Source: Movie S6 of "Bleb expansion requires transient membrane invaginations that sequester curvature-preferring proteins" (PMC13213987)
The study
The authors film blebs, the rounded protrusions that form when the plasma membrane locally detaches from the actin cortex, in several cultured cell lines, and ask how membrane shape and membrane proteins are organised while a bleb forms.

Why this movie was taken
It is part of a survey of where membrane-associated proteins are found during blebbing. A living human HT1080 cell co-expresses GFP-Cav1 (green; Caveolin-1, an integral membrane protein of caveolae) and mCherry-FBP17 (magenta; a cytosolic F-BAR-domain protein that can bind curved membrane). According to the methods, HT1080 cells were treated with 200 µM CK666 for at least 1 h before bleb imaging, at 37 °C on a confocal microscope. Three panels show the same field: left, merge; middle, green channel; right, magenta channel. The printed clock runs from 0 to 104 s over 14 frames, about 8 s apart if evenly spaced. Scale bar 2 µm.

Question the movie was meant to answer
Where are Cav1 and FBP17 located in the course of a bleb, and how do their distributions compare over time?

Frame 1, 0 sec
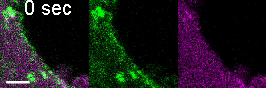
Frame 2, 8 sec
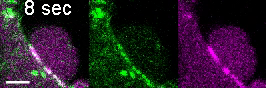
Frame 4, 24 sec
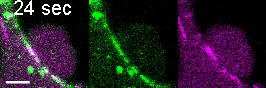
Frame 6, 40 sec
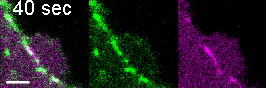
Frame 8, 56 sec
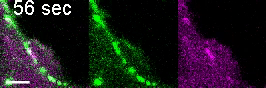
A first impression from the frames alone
At least one lasting base 'patch' may be a pre-existing Cav1 body that docked there, not a fragment of the retained row. Seen: at 0-8 s a large Cav1 body lies just beneath the row. At 16 s a body of similar size abuts the row, roughly 0.4 µm further out, beside an FBP17 spot. From then to about 88 s a bright, rounded Cav1 patch stays almost at that position. Inference: if this is one object, the patches of the late base have two origins, retained membrane and docked Cav1 carriers, so 'the row breaks into patches' is incomplete. The body stops at the base and does not enter the bleb, so the old cortex or retained membrane may catch carriers moving with the flow. Identity across the 8 s gap is not proven.

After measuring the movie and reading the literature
Bleb base and a nearby Cav1 body converge
In the one bleb of this movie, a Caveolin-1 body already lying half a micrometre under the membrane before the bleb formed and the Caveolin-1 row at the bleb base draw together until they cannot be told apart, but the movie does not show whether they join.

The tests that would settle this, fast 3D tracking, photoconversion or a surface label, cannot be run here, and one late measurement goes against it. What remains is one event in one bleb, with 0 clear repeats in 3 other movies.

When a bleb inflates, Cav1 stays behind in a row at its base with FBP17. The first reader proposed that one lasting base patch was a Cav1 body that moved outward and docked. There are in fact two bodies beneath the row at 0-8 s. The near one lies about 0.5 µm behind the row before the bleb forms; the other is 1.0-1.5 µm deep. Deep bodies shift 0.44-0.83 µm per frame, and one is still separate after the patch appears, so it would have to jump 0.67 or 1.06 µm. The near body steps at most 0.28 µm. If a prior body fed the patch, it was the near one.

Body and row are two resolved components at 0, 8, 16, 24 and 32 s, the gap falling from 0.52 to 0.36 µm, and cannot be resolved at 40-48 s. FBP17 peaks on the row side while the two are apart. In the image frame the body is still and the row moves inward, and flanking row segments do the same. But the off-bleb cell edge also shifts inward by about 0.16 µm between 8 and 48 s. The gap truly closes; which partner moves is not established, and neither docking by flow nor a base sinking onto a fixed body is shown.

What follows is less favourable. At 56-64 s one peak dominates on the row side with only a weak inner shoulder, and the bright area has halved to about one body. Body and row may have joined, or the body may have left the plane. Chance alone would put a site this near a row patch about 60% of the time. Clipping prevents a mass budget. The body's apparent FBP17 excess before the bleb failed a depth-matched control, so a prior surface connection is neither supported nor excluded.

Fig. 3A prints five of these frames, labels the region as an SBI and leaves the bodies unmarked. The text describes SBI fragments going inward, not bodies joining. Cav1 FRAP reaches only about 0.25 in 30 s, so such events cannot be the main supply. Dwelling Cav1 vesicles, FBP17-built caveolar rosettes and returning caveolar carriers are known. New is only the setting, seen once: a caution that a base patch may not consist solely of retained row membrane.

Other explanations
1. Late patch is a row fragment and B left the plane or dispersed (about 35%). For: dominant row-side peak at 56-64 s; halved area; row patches are about 1 µm apart, so a random site lies within 0.31 µm of one 57-63% of the time. Against: short continuous steps and overlap at 40-48 s.
2. B is from the start a deep part of a surface-connected invagination or caveolar rosette, so nothing docks (about 15%). For: small steps, 0.5 µm depth. FBP17 at B at 0 s is 3.6 s.d. above deep cytoplasm, but 18% of depth-matched sites are as bright, so this support fails. No surface label.
3. Deep mobile body A docked (about 5%). Against: needs 0.67 or 1.06 µm jumps; a deep body is still separate at 16 and 24 s.
4. Artefact. Bleed-through is not the cause: green bodies of 203-239 have red near their surroundings in most cases, with one exception, 80 against 61 at 64 s. Drift cannot create the changing gap but can create the impression that only the row moves.

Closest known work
Nearest: PMC13213987 (source, opened in passages and figures): same movie, Cav1 held at SBIs, fragments going inward; no body joining the base.
PMC8800513 (passages opened): Cav1 vesicles dwell, or go and dwell, along actin; like a short-stepping B beside mobile deep bodies; no blebs.
PMC6925243 (passages opened): FBP17 builds caveolar rosettes and moves with Cav1; no blebs.
PMC7939723 (review, passages opened): caveolar vesicles can detach and return to the membrane.
PMC3531403 (passages opened): Cav1 carriers return to the membrane on re-adhesion.
Left as new: only the place, a prior Cav1 body converging with a bleb base, seen once. Searches gave nothing closer.

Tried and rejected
Deep body A as source: rejected on step length and coexistence. 'Only the row moves': narrowed, because the off-bleb edge shifts too. Two components after 48 s: no clean answer, mostly one dominant peak. Mass addition as a fusion test: no clean sum, unusable with clipping. FBP17 on B before the bleb: failed depth-matched control. Position alone: too likely by chance. Bleed-through: not the cause. Repeat in S7, S8, S9: 0 of 3 clear.

